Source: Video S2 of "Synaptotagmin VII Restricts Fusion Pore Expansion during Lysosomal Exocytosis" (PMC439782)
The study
The authors use total internal reflection fluorescence microscopy (TIR-FM) to follow individual lysosomes in wild-type and synaptotagmin VII (Syt VII) knockout mouse embryonic fibroblasts after cellular calcium is raised.

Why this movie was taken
It shows a single Syt VII knockout cell, starting immediately after addition of 10 µM calcium ionophore (A23187), at 37 °C; Video S1 is the wild-type counterpart. Lysosomes are loaded with 70 kDa FITC–dextran, a marker of their lumen. One greyscale panel. TIR-FM excites only a thin layer next to the coverslip (evanescent field depth about 70–120 nm), so brightness depends on distance from the coverslip and amount of dextran; FITC is also partly quenched at acidic pH and bleaches. Acquired at 5 frames/s, with alternate frames shown (125 frames). The clock (mm:ss) counts from the start of the video and runs 00:00 to 00:42; the stated rate would give about 50 s. No scale bar.

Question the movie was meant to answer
What happens to individual dextran-loaded lysosomes near the basal surface of a Syt VII knockout cell after ionophore, and when?

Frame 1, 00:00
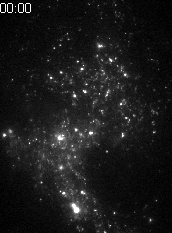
This mouse embryonic fibroblast is spread on glass, and its basal cytoplasm holds many lysosomes carrying endocytosed FITC–dextran in their lumen. In other work, lysosomes near the plasma membrane act as calcium-regulated secretory organelles: a calcium rise drives SNARE-mediated fusion, which exports contents and supplies membrane for wound repair. Synaptotagmin VII, a high-affinity calcium sensor on lysosomes, is thought to couple calcium to that fusion and to restrain how far the pore opens. This cell lacks it, so the ionophore tests whether lysosomes can still fuse and, if so, how completely they empty. Full release should make a lysosome flare as its acidic lumen neutralises, then spread dextran outward as a cloud and vanish; withdrawal from the membrane would dim it without a cloud.

At the start, the lysosomes are discrete and scattered through the broad lamellar region and along a narrower extension, so a large population already lies within reach of the basal membrane. Their brightness varies widely, probably reflecting dextran load, pH and distance from the membrane; the brightest spots may be large or clustered lysosomes. Haze around some could be out-of-focus dextran or early release, which one frame cannot separate. Calcium may already be rising, but no fusion can be identified yet.

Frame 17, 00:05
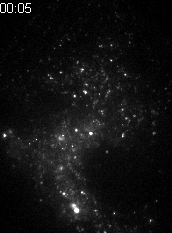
About four seconds after the recording starts, a lysosome at the junction between the lamella and the extension fuses with the basal membrane and releases dextran. A site with only faint signal flares beside a bright lysosome, a broad halo spreads over several micrometre-scale organelles' widths, and within about a second only faint haze remains. The flare fits lumenal FITC dequenching as protons escape, and the spreading cloud means the pore passed 70 kDa dextran into the gap beneath the cell. Syt VII is therefore not essential for fusion; another calcium sensor probably triggers it here. The neighbouring bright lysosome survives, so release is confined to one organelle, or a very few. A weaker, transient glow beside the brightest pair in the extension may be a second fusion.

Most other lysosomes keep their positions but dim gradually without clouds, probably mainly through bleaching. Some, including a bright one high in the lamella, fade more strongly, perhaps by withdrawing from the membrane.

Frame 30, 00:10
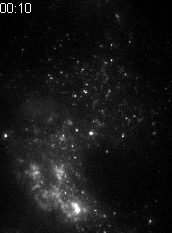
Lysosome exocytosis becomes strongly regional: the extension turns highly active while most lamellar lysosomes stay put and dim slowly. At 00:07 a weakly labelled cluster midway along the extension flares about as brightly as the first event, with a wide halo, as expected when lysosomes open, neutralise and release dextran. It fades far more slowly: most of the added signal is still there a second later and nearly half after two seconds, by when it has become a mottled patch. Several lysosomes fusing in turn, slow pores or hindered escape could all explain this.

From 00:08 further patches brighten in succession on both sides of the extension, merging into a broad glow by 00:10. This probably combines more fusions with dextran held in narrow pockets; deeper lysosomes moving toward the membrane, or losing acidity to the ionophore without fusing, could contribute. One clear release lies elsewhere: at 00:09, in a lysosome-poor flank of the lamella with no visible organelle beforehand, a round cloud appears within one sampled interval, roughly doubles in width by the next and lingers only as haze. A compact lysosome that appears beside the brightest pair at 00:06 shows no initial cloud, suggesting arrival or dequenching rather than release.

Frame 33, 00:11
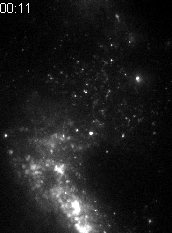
Exocytosis now recruits more of the lamella. Near its outer edge, a barely visible lysosome brightens within about a third of a second, then gains a halo by 00:11 while its core stays bright. This fits lumenal FITC dequenching as a pore opens, followed by the first escape of dextran; whether the lysosome empties fully is not yet clear. At the junction with the extension, another compact flare becomes a diffuse patch by the next time point, a faster dispersal that suggests release with little hold-up.

Farther along the extension, an intense cluster lights up abruptly and persists, while soft, rounded patches appear along its opposite margin. These probably mix fusions, trapped dextran and lysosomes neutralising or nearing the membrane. Several of the brightest lamellar lysosomes remain unchanged, so being visible near the membrane does not ensure fusion; responders may be deeper, more strongly quenched, or better primed. Without Syt VII, calcium still recruits new release sites about eleven seconds in.

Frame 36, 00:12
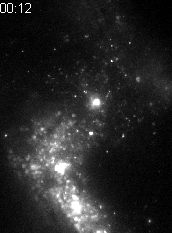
Lysosome exocytosis now reaches the middle of the lamella. A lysosome with no obvious earlier signal flares there within a single sampled interval (about a third of a second) and already has a halo, as expected if its lumen neutralises and dextran begins to escape together. The outer-edge lysosome left unresolved earlier has now lost most of its signal and its halo in under a second, leaving a dim core. It therefore probably released most of its dextran, with some held back or still dispersing. A neighbour along that edge bursts into a soft cloud that thins to haze almost at once, so release there is quick.

At the junction, rounded spots multiply toward the lamella and a bright cluster enlarges without clearing. Few show separate clouds, so neutralisation or approach of the basal membrane to the glass may contribute alongside fusion. The bright lysosome beside this region still does not respond.

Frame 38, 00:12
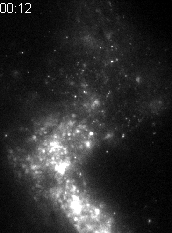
The mid-lamella lysosome that had just flared now empties: its saturated core shrinks within one sampled interval (about a third of a second), and by the next only a dim core and mottled haze remain. Loss of signal alongside a spreading halo fits dextran leaving through the pore better than withdrawal from the membrane, with a small remainder probably retained or trapped beneath the cell. A second lysosome, in the upper lamella, goes from barely visible to a haloed flare to faint haze over the same two intervals. Without Syt VII, individual lysosomes can therefore still discharge most of their visible cargo in under a second.

At the junction, by contrast, the lysosome cluster brightens and broadens without clearing, and a new bright spot appears on its lamellar side. A soft, elongated patch nearby may be dextran spreading unevenly after an unsampled fusion. The long-visible bright lysosome beside them remains intact, so even neighbours respond independently.

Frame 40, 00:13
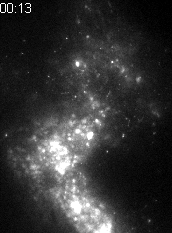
Exocytosis now spreads through the upper lamella, with several lysosomes responding almost together. Within one sampled interval, at least four weak or invisible sites brighten there. Two become soft patches that fade into a broader haze by the next time point, as expected for dextran escaping rapidly through open pores. A compact one dims without an obvious cloud, so its release is uncertain. The brightest stays compact with only a faint surround, perhaps because its lumen has neutralised but its dextran is retained, or because it has just moved closer to the membrane. More patches then appear in a row toward the outer edge.

At the junction, the long-visible bright lysosome that had not responded suddenly broadens and brightens. It may be starting to fuse, though an adjoining lysosome could be lighting up instead; no clearing is visible yet. New spots also link this region to the mid-lamella, so without Syt VII the calcium response is still recruiting lysosomes cell-wide, probably as local calcium and readiness to fuse allow.

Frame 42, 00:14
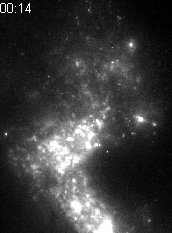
Lysosome exocytosis continues at the lamella's outer edge, where a nearly invisible lysosome flares with a halo within one sampled interval, as its lumen neutralises and dextran begins to escape. By the next time point its core has shrunk and an uneven haze surrounds it, but much signal remains, so emptying is slower or less complete here than at the mid-lamella site. A smaller spot lights up beside it, and another haloed lysosome appears in the upper lamella, too recently to show its outcome.

The row of upper-lamella patches disperses into faint haze, supporting dextran release there. The bright compact lysosome nearby fades stepwise to a dim spot, which weakens the idea of stable retention; slow release and withdrawal both remain possible.

At the junction, the long-visible lysosome becomes smaller and irregular without a distinct cloud, while its neighbours along the cell margin brighten in turn. Partial release is possible, but crowding obscures it.

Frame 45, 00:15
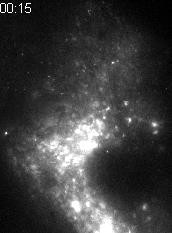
The two lysosomes left unresolved in the lamella now empty, showing that without Syt VII even brightly flaring organelles can discharge nearly all their visible dextran. In the upper lamella, the compact core gives way within one sampled interval to a broad cloud, which then thins to haze: a clear sign of release rather than withdrawal. The outer-edge lysosome collapses to a dim patch over the same interval and is only a faint streak by 00:15, so the earlier suggestion of incomplete emptying there looks wrong; release was only slightly slower.

Its smaller neighbour first dims, then brightens sharply and keeps its core, while another spot lights up beside it. A small, soft cloud also appears at 00:14 on the far side of the dark area, where no lysosome was visible, and starts to fade by the next interval, so release has begun there too. Two more compact lysosomes appear between the outer edge and the junction and persist without distinct clouds. They have probably neutralised or neared the membrane, and may be starting to fuse. At the junction, the lysosomes along the inner margin merge into a brighter mass, where trapped dextran and new fusions cannot be separated.

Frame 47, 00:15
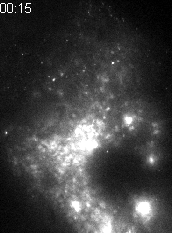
Lysosomes across the dark area from the extension now respond strongly, following the small cloud there a second earlier. One that was only a weak spot flares with a halo within one sampled interval, and by the next its core and halo have grown larger and brighter. Lumenal neutralisation and escaping dextran would explain this continued rise over about 0.7 s, though added fusions or approach to the membrane could contribute; emptying is not yet visible. Another haloed lysosome appears between it and the outer-edge group, so active sites now partly ring the dark area. That area may be the nucleus, with lysosomes excluded beneath it, in which case the "junction" and "outer edge" of earlier notes would be perinuclear cytoplasm.

Of the two compact lysosomes left unresolved, one fades into faint haze, while the other brightens and gains a surround, consistent with a pore opening. The outer-edge pair dims in sequence, the smaller after a brief flare. The junction mass persists, showing no clear net emptying.

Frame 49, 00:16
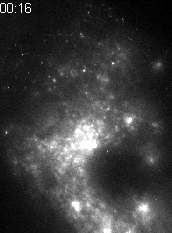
The large lysosome across the dark area now releases much of its dextran. Its saturated core shrinks only slightly at first, then collapses within one sampled interval to a smaller core, while its halo loosens into a wide, uneven haze. This settles the earlier uncertainty in favour of release through a pore that passes 70 kDa dextran. The bright phase outlasted those of the fastest lamellar events, perhaps because of a larger load, slower pore opening or several fused organelles; the remaining core may still be emptying. The haloed lysosome beside the same area fades in steps to a faint spot in haze, also fitting release.

In the upper lamella, a weak site brightens and disperses into a soft patch by the next time point, a quick, probable fusion. A haloed spot appears abruptly near the far cell edge, its outcome unknown. The compact lysosome that had gained a surround shrinks modestly, so it may be emptying slowly. The junction mass dims slightly but remains crowded, so Syt VII-independent release still proceeds at very different rates within one cell.

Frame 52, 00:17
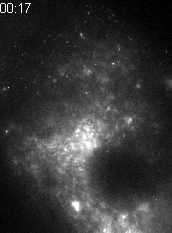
Lysosomal emptying outpaces new flares around the dark area during this second. The large lysosome there loses its remaining saturated core stepwise, ending as a pale, diffuse patch, so nearly all its visible dextran has left the bright core; the patch may be dextran lingering beneath the cell. The haloed spot farther round the same border fades out, and the one at the far cell edge disappears within one sampled interval (about a third of a second). Its earlier halo favours rapid release, though withdrawal is possible. The compact lysosome near the mid-lamella dims gradually to a small remnant, supporting slower emptying.

New responders still appear: a spot lights up in the extension and broadens by the next time point, and two others emerge in the upper lamella and at the cell edge, outcomes unknown. The junction mass dims slightly, probably through dextran clearance plus bleaching, while the brightest pair in the extension stays saturated. Syt VII-independent release thus remains asynchronous, bypassing some lysosomes.

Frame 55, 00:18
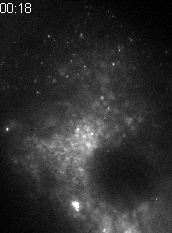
Lysosomal discharge and dextran clearance now outweigh new release in this Syt VII-lacking cell. The two unresolved spots, in the upper lamella and at the cell edge, lose nearly all their signal within one sampled interval (about a third of a second). Without a resolved spreading cloud, rapid release is likely but withdrawal remains possible. A soft upper-lamella patch thins to haze over two intervals, better fitting dextran dispersal.

At the junction, the crowded mass dims at a rate that would halve it in about four seconds, leaving several compact lysosomes standing out from the haze. That is about twice as fast as the cytoplasm faded before the burst, so bleaching alone is unlikely to explain it; dextran is probably escaping while some organelles retain cargo. The brightest pair in the extension no longer makes a good reference, since its clipped signal hides small losses and its lower member is already fading.

Recruitment has slowed but not stopped: a compact lysosome appears above the junction, and one at the lamellar margin brightens stepwise while shifting slightly. Neither shows a clear cloud, so approach to the membrane or neutralisation may explain them.

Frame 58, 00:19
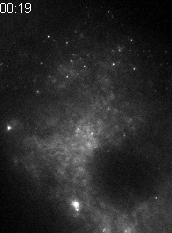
Dextran signal keeps clearing from the junction while new lysosomal activity falls to a few small events. The mottled haze there dims steadily over about a second. Of the compact lysosomes that stood out, one disappears within one sampled interval and another softens into a diffuse patch, while one stays sharp. Escape of released dextran probably contributes, with bleaching. Yet the round, probable nucleus stays dark inside the glow, which freely spreading dextran beneath the cell should have filled in. Part of the haze may therefore come from unresolved lysosomes in the cytoplasm, or from dextran held back by tight adhesion. Defocus is unlikely, since upper-lamella spots stay sharp.

One probable fusion occurs in the upper lamella: a small spot appears, becomes a soft patch by the next interval, then fades to haze. Even late and with a small visible load, release without Syt VII remains quick. Another lysosome nearby brightens stepwise without a cloud, as does the lamellar-margin one, which also shifts slightly inward; both fit approach to the membrane or neutralisation better than emptying. The brightest pair in the extension still holds label, though its lower member fades faster than the upper.

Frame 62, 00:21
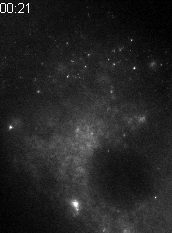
Lysosome exocytosis persists at a low rate about twenty seconds in, while the dextran haze keeps clearing. Beside the dark, probably nuclear area, a weak spot becomes a small, soft cloud and is almost gone by the next sampled interval, so a late fusion can still discharge quickly without Syt VII. By 00:21 two more soft patches appear abruptly, one at the outer edge near the upper border of that area and one in the upper lamella toward the cell edge. Both look like freshly released dextran, but their clearance is not yet visible.

Other lysosomes change without clouds. A bright one in the upper lamella fades stepwise over about a second, fitting withdrawal from the membrane better than release, while one above the junction brightens and stays compact, probably by nearing the membrane or neutralising. The lamellar-margin lysosome creeps further inward while others nearby keep their places, so it is being moved individually and has not emptied. The junction haze dims smoothly, through dextran loss plus bleaching. In the extension's brightest pair, the lower member keeps fading without a cloud while the upper stays bright.

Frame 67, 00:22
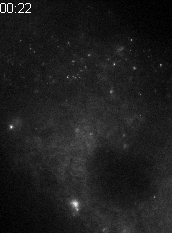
The two fresh patches left unresolved now clear, confirming that lysosomes without Syt VII still release dextran more than twenty seconds in. The one in the upper lamella toward the cell edge spreads into a wider, fainter cloud within one sampled interval and is gone by the next, as expected for rapid escape. The one at the border of the probable nuclear area thins over about a second to a faint haze, perhaps because dextran leaves more slowly through a tighter gap beneath the cell. At the far upper rim of the lamella, another weak spot gives way to a faint, soft patch at 00:21 that is almost gone within two intervals, a small probable release.

Along the nuclear border, a lysosome emerges stepwise, peaks and stays compact without a cloud, so it has probably neared the membrane or neutralised. Elsewhere, an isolated lamellar lysosome fades out over about two intervals with no halo, which fits withdrawal better than release. In the upper lamella, a small irregular group softens late, possibly starting to release. The junction haze keeps dimming. The lamellar-margin lysosome holds its cargo, while the brightest pair fades in place.

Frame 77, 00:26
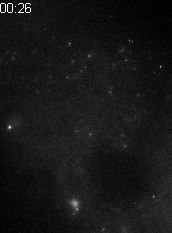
Lysosome exocytosis has largely subsided in this cell: over about four seconds no flare with a spreading cloud is resolved, although brief fusions between sampled frames could be missed. The junction haze falls by about a third but still stands above the probable nucleus, which remains a clear dark disc. Dextran loss and bleaching both probably contribute, since the brightest pair in the extension also dims by about a third without a new cloud. The lasting shadow suggests that the remaining haze is not dextran spreading freely beneath the cell; it may be unresolved lysosomes or dextran held in place.

In the upper lamella, several lysosomes fade over one to two seconds without halos, which suits withdrawal and bleaching better than release. A few others brighten while staying compact, and one spot near the upper edge resolves into two. Most persisting lysosomes barely move together, so there is little stage or cell drift. A few move on their own: the lamellar-margin lysosome now turns back outward, and one near the far edge shifts along the cell, so transport or local cytoplasmic movement continues.

The burst probably wanes as release-ready lysosomes run out or calcium-dependent triggering weakens, leaving some lysosomes loaded.

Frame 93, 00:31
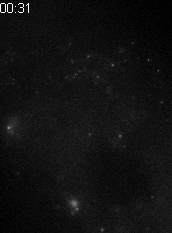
Lysosome exocytosis has slowed but not ended: two more lysosomes appear to release dextran about thirty seconds in. In the lamella, above the probable nuclear area and toward the outer edge, weak spots brighten by 00:29, spread into a soft cloud by 00:30 and are almost gone by 00:31, as expected for fusion and rapid dextran escape.

The lamellar-margin lysosome, which had held its cargo for over ten seconds, stays bright and compact until 00:30. By 00:31 its core has collapsed to a dim remnant inside a broader, mottled haze. Faint haze was already beside it, but the widening as the core shrinks favours release over withdrawal. Remaining loaded near the membrane therefore did not mean it was permanently unable to fuse; triggering may simply have been late.

Elsewhere, upper-lamella lysosomes fade without halos while a few compact ones brighten, suggesting continued movement relative to the membrane. The brightest pair in the extension dims slowly, without a new cloud.

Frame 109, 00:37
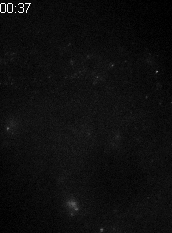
Lysosome exocytosis has nearly stopped, but a few probable late releases show that fusion competence without Syt VII outlasts the main burst. Beside the brightest pair in the extension, a soft patch appears at 00:35 and is gone by 00:36. This suggests a small neighbour fused and lost its dextran quickly, since the pair keeps its shape and only dims steadily, mainly through bleaching. By 00:37, weak spots near the far edge of the upper lamella give way to a diffuse patch, and a lysosome above the probable nuclear area softens from compact to hazy. Both could be releasing, but the outcomes are not yet visible.

The lamellar-margin lysosome's haze thins over about six seconds while a sharp, fading core persists, so its emptying was probably incomplete, or an unfused organelle sits beside it. Another far-edge lysosome brightens until about 00:35 without a cloud, then dims slightly, fitting movement relative to the membrane or neutralisation. Most other upper-lamella lysosomes simply fade in place.

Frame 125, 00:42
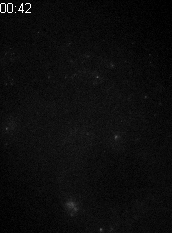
Lysosome exocytosis has nearly stopped by the end of the recording, but one more clear release occurs. The diffuse patch at the far edge of the upper lamella clears by the next sampled interval, supporting release there. A bright compact lysosome nearby, which had been dimming slowly, loses its core at 00:39 within one interval as a broad, soft cloud spreads several times wider than the organelle; the cloud is mostly gone by the next. The signal around it rises as the core vanishes, which fits dequenching and escape of dextran and rules against withdrawal. It had stayed visible near the membrane for many seconds beforehand, so a visible, loaded lysosome can remain able to fuse nearly forty seconds in.

The lysosome above the probable nuclear area, which I thought might be releasing, instead regains a brighter, compact core and keeps it to 00:42, so it has probably moved closer to the membrane or neutralised. The brightest pair and the lamellar-margin remnant fade in place, mainly through bleaching.

Without Syt VII, this cell therefore still released dextran from many lysosomes, often within a second, mostly between 00:07 and 00:22, while leaving some loaded. Whether this differs from wild-type release requires the counterpart movie.

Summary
Lysosomes near the basal membrane hold dextran in an acidic lumen. When raised calcium triggers fusion, a lysosome should flare as FITC dequenches, then lose its core as dextran spreads beneath the cell. At 00:00 this Syt VII knockout fibroblast holds scattered, discrete lysosomes. The first resolved release comes at 00:04, at the junction of lamella and extension. From 00:07 the extension becomes active, with an isolated release on the lamellar flank at 00:09, and by 00:11–00:16 the response reaches the junction, lamella and the border of a dark, probably nuclear area. The cell's overall signal nearly quadruples between 00:06 and 00:15, then falls to less than half its peak by 00:22. Many responders were faint or invisible beforehand. Isolated ones often flare and empty within about a second, while crowded regions glow for several seconds, where fusion, trapped dextran, neutralisation and approach to the membrane cannot be separated. New releases decline after 00:17 and become sparse after 00:22, with a few from 00:29 to 00:39. By 00:42 little signal remains, through dextran escape, withdrawal and bleaching, and a few lysosomes are still labelled.

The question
Largely answered for this cell. Without Syt VII, many individual lysosomes still appear to fuse and release 70 kDa dextran, from 00:04 onward and mostly between 00:07 and 00:22. The clearest cases flare, gain a halo and collapse to haze: the mid-lamella lysosome at 00:12, the upper-lamella one at 00:14–00:15, and the large one across the dark area at 00:15–00:17. Some retain cargo or release late, as at the lamellar margin at 00:31 and the far edge at 00:39. Many others fade without clouds, so their fate is unclear. In the wild-type counterpart cell, filmed from 30 s after ionophore, comparable sudden brightenings stay sparse for about a minute and cluster only near 01:06–01:12, and its glow has not declined by 01:24. The knockout cell thus responds sooner and loses its signal faster, but one cell of each, with different start times and possibly different exposure, cannot establish how Syt VII changes release. Absolute times are uncertain by about a fifth, because clock and frame rate disagree.

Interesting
1. Many responders were scarcely visible beforehand, while some bright lysosomes outlasted the burst. Releasable lysosomes may be deeper or more acidic, or the ionophore, which exchanges calcium for protons, may neutralise some without fusion. The probable nucleus also stays a dark disc within the haze for over ten seconds, at a steady third of the brightness across it, so much of the haze may be unresolved lysosomes or held-back dextran, not dextran diffusing freely beneath the cell. The patterns are fairly certain, their cause is not. A pH-insensitive dextran alongside FITC, with combined TIR and widefield imaging, would separate these.

2. The response is strongest first in the extension, then reaches the junction, lamella and border of the dark area, although single releases occur at the junction at 00:04 and on the lamellar flank at 00:09. Calcium entry, lysosome priming or ionophore delivery could set this order. Confidence is moderate, from one cell. Simultaneous calcium imaging, uniform calcium uncaging and a nuclear dye would test it.

3. Release times vary: isolated lysosomes can clear within a second, the extension cluster at 00:07 still keeps nearly half its added signal after two seconds, and the lamellar-margin lysosome responds at 00:31 and leaves a core. Pore size, load, several organelles fusing in turn or tight adhesion could explain this; confidence is low to moderate. Small and large dextrans, a lysosomal membrane marker and faster imaging would help.

